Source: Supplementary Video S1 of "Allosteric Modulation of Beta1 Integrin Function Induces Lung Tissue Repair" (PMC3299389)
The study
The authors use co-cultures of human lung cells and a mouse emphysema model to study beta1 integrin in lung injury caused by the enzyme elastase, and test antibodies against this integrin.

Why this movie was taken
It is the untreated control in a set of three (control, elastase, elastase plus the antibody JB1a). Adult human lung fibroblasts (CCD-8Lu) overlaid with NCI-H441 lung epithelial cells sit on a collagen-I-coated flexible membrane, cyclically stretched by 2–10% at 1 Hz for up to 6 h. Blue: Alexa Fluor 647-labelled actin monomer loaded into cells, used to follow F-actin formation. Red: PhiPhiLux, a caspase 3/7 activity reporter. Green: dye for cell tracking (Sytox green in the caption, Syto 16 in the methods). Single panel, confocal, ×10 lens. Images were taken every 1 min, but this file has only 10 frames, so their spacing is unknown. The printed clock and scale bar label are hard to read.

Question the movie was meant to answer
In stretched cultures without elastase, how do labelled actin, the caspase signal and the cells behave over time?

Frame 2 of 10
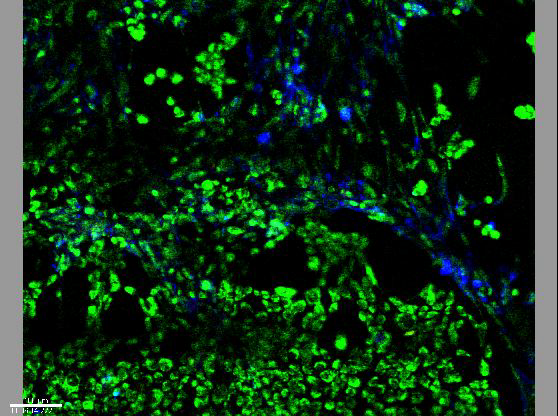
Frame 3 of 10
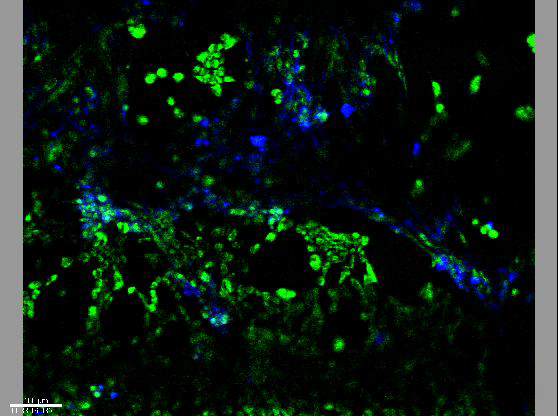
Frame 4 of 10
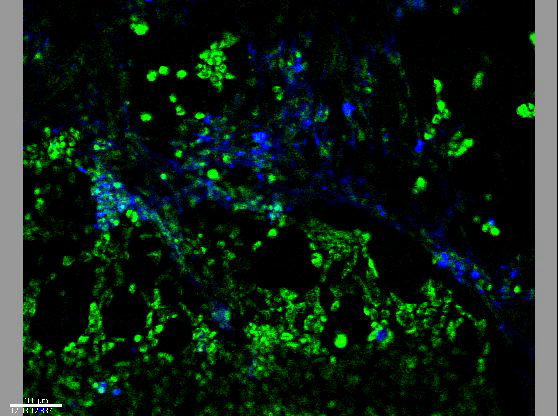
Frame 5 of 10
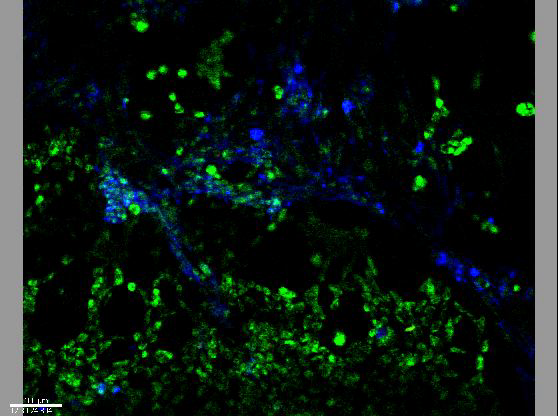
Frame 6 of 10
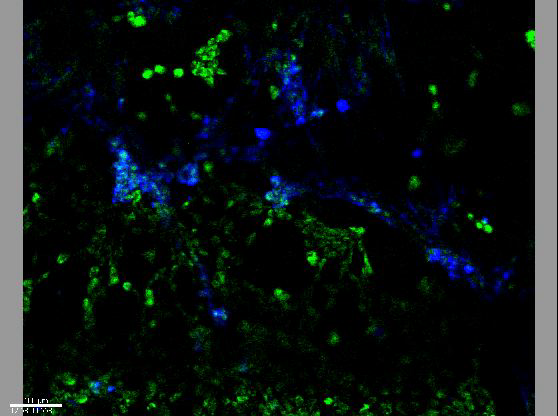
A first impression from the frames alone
Stepwise pull of an actin-rich cluster, then sudden loss of its compact form and an open gap, in a culture without elastase. Seen: the cluster gets denser and moves inward and upward over frames 2-6 while most rounded cells nearby keep their places. Between frames 6 and 7 it becomes a diffuse strand well above a dark gap bordered by dye-marked cells. Known: fibroblasts shorten through actomyosin and can tear from weaker anchorages. Inference: slow contraction followed by failure of an attachment, so the control is not mechanically quiet and part of any retraction seen with elastase may not need elastase. Focus drift could explain some of the dimming, but not the motion relative to neighbours.

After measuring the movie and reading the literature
Actin-rich cell cluster drifts, then disappears in control
In one stretched lung cell culture without elastase, one patch of actin-labelled cells moves past neighbours that mostly stay put and is then lost with the strand tying it down, leaving a gap to the end of the movie; the frames appear too far apart to show whether this was sudden, and the cause was not tested.

First, what could not be tested: these files have no beads, z-stack, inhibitor, static well or 1-min frames, so contraction, adhesion failure and abruptness stay inference. The finding concerns one cluster in one field.

The movie is the untreated control; Figure 12's control row shows the same field. Lung fibroblasts and epithelial cells share a stretched membrane, and blue marks loaded actin.

The observation largely holds. With common drift removed, the cluster moves about 46 px between frames 3 and 6, rightwards and then upwards. Around it, 29 of 31 and 35 of 40 landmarks stay within 5 px in the first two steps, but only 18 of 26 in the last, which also changes focus. The cluster brightens without narrowing. Its diagonal leg weakens in frame 6, and in frame 7 cluster and leg are nearly gone: blue falls from 55.7 to 5.2 and stays near 5 to frame 10. The leg's foot stays but dims.

Focus is the main worry. In the JB1a movie a cluster dims to a fifth and returns, with its green signal, so focus can imitate loss. Here nothing returns, and the surrounding ring matches between frames 5 and 7 about as well as between 4 and 5 (0.72, 0.74). Against this, the area just above is less well matched (0.73 against 0.86), and green falls at the site too. A cluster lifted to another depth is not excluded.

How unusual is it? Applying one rule to all compact clusters, 2 of 5 in the control are lost to the end, this one and the strand beside it; 0 of 11 with elastase and 0 of 5 with elastase plus JB1a. A second seed frame gives 1 of 6, 0 of 17 and 0 of 4. With one field per condition this says nothing about treatment. An actin strand does break in the elastase movie, by eye.

'Sudden' fails: the barely legible clock suggests 20-30 min per frame. I give tension-driven parting of the strand network 0.55, focus or lifting 0.2, passive detachment 0.15.

The paper prints the before and after without comment. Contractile retraction of fibroblast layers (PMC8478414), rupture under myosin tension and stretch-induced bare areas are known. What is left is one more instance, in a stretched lung co-culture. Its use is as a caution: this control field is not mechanically quiet.

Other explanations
1. Focus, tilt or an intact cluster lifted to another depth (about 0.2). For: in S3 a blue cluster falls 62.7 -> 11.4 and recovers to 51.4, with green 48.0 -> 12.0 -> 38.1; in S1 green at the cluster site also falls (30.9 to 13.4, f5-f7); the zone above the cluster is less well matched (0.73 vs 0.86). Against: no recovery in four frames; ring match 0.72; other blue objects little changed from f5 to f7 (LL pair 23.7 vs 24.7, top cluster 29.0 vs 32.6, right strand 21.0 vs 19.5).
2. Passive detachment by cyclic stretch, flow or handling (about 0.15). For: cells thin out over the movie and stretch is known to detach cells. Against: directed drift before loss.
3. Label loss or bleaching (about 0.07). Against: other blue objects keep their brightness.
4. Different stretch phase (about 0.03). Against: neighbours would shift too; common shift is at most 9 px and was removed.

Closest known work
Nearest opened: PMC8478414: fibroblast monolayers retract and condense on soft substrates, likened there to contractility-driven active dewetting. Same: gathering of a fibroblast layer. Differs: rat embryonic cells, patterned, no epithelium, no cyclic stretch, no strand break in the passages read.
PMC11525174 (opened): suspended epithelial monolayers rupture under tension; raised myosin contractility suffices. Differs: no substrate anchorage.
PMC3929719 (opened): 20% cyclic stretch for 8 h leaves cell-free area in A549 monolayers. Differs: end-point, larger strain, no fibroblasts.
PMC12401065 (opened): alveolar epithelial-fibroblast co-cultures in Flexcell. Nearest system; fixed end-point images, no cluster failure in the passages read.
PMC8292395 (opened): epithelial cells retract on relaxation from stretch; single-cell scale.
Left as new: only the sequence drift, leg thinning, loss, in one cluster of a stretched lung co-culture without protease.

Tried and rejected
Whole-frame phase correlation was unreliable between dissimilar frames, so green landmarks were used. 'Sudden' rejected: apparent clock spacing. Increasing compactness rejected after frame 3: RMS width flat. Global loss fractions rejected as evidence, since focus shifts also give large values (S1 7->8, 0.284; S1 6->7, 0.246; S3 8->9, 0.245). 'Neighbours stay put' narrowed for 5->6: 18 of 26. 'Green cells of the cluster also vanish' dropped as evidence against label loss alone, because focus does the same in S3. Duplicates (S2 frames 8-9, S3 frames 1-2) not counted. Control-versus-elastase rates dropped: one field each. The active-dewetting paper cited in PMC8478414 was not opened.

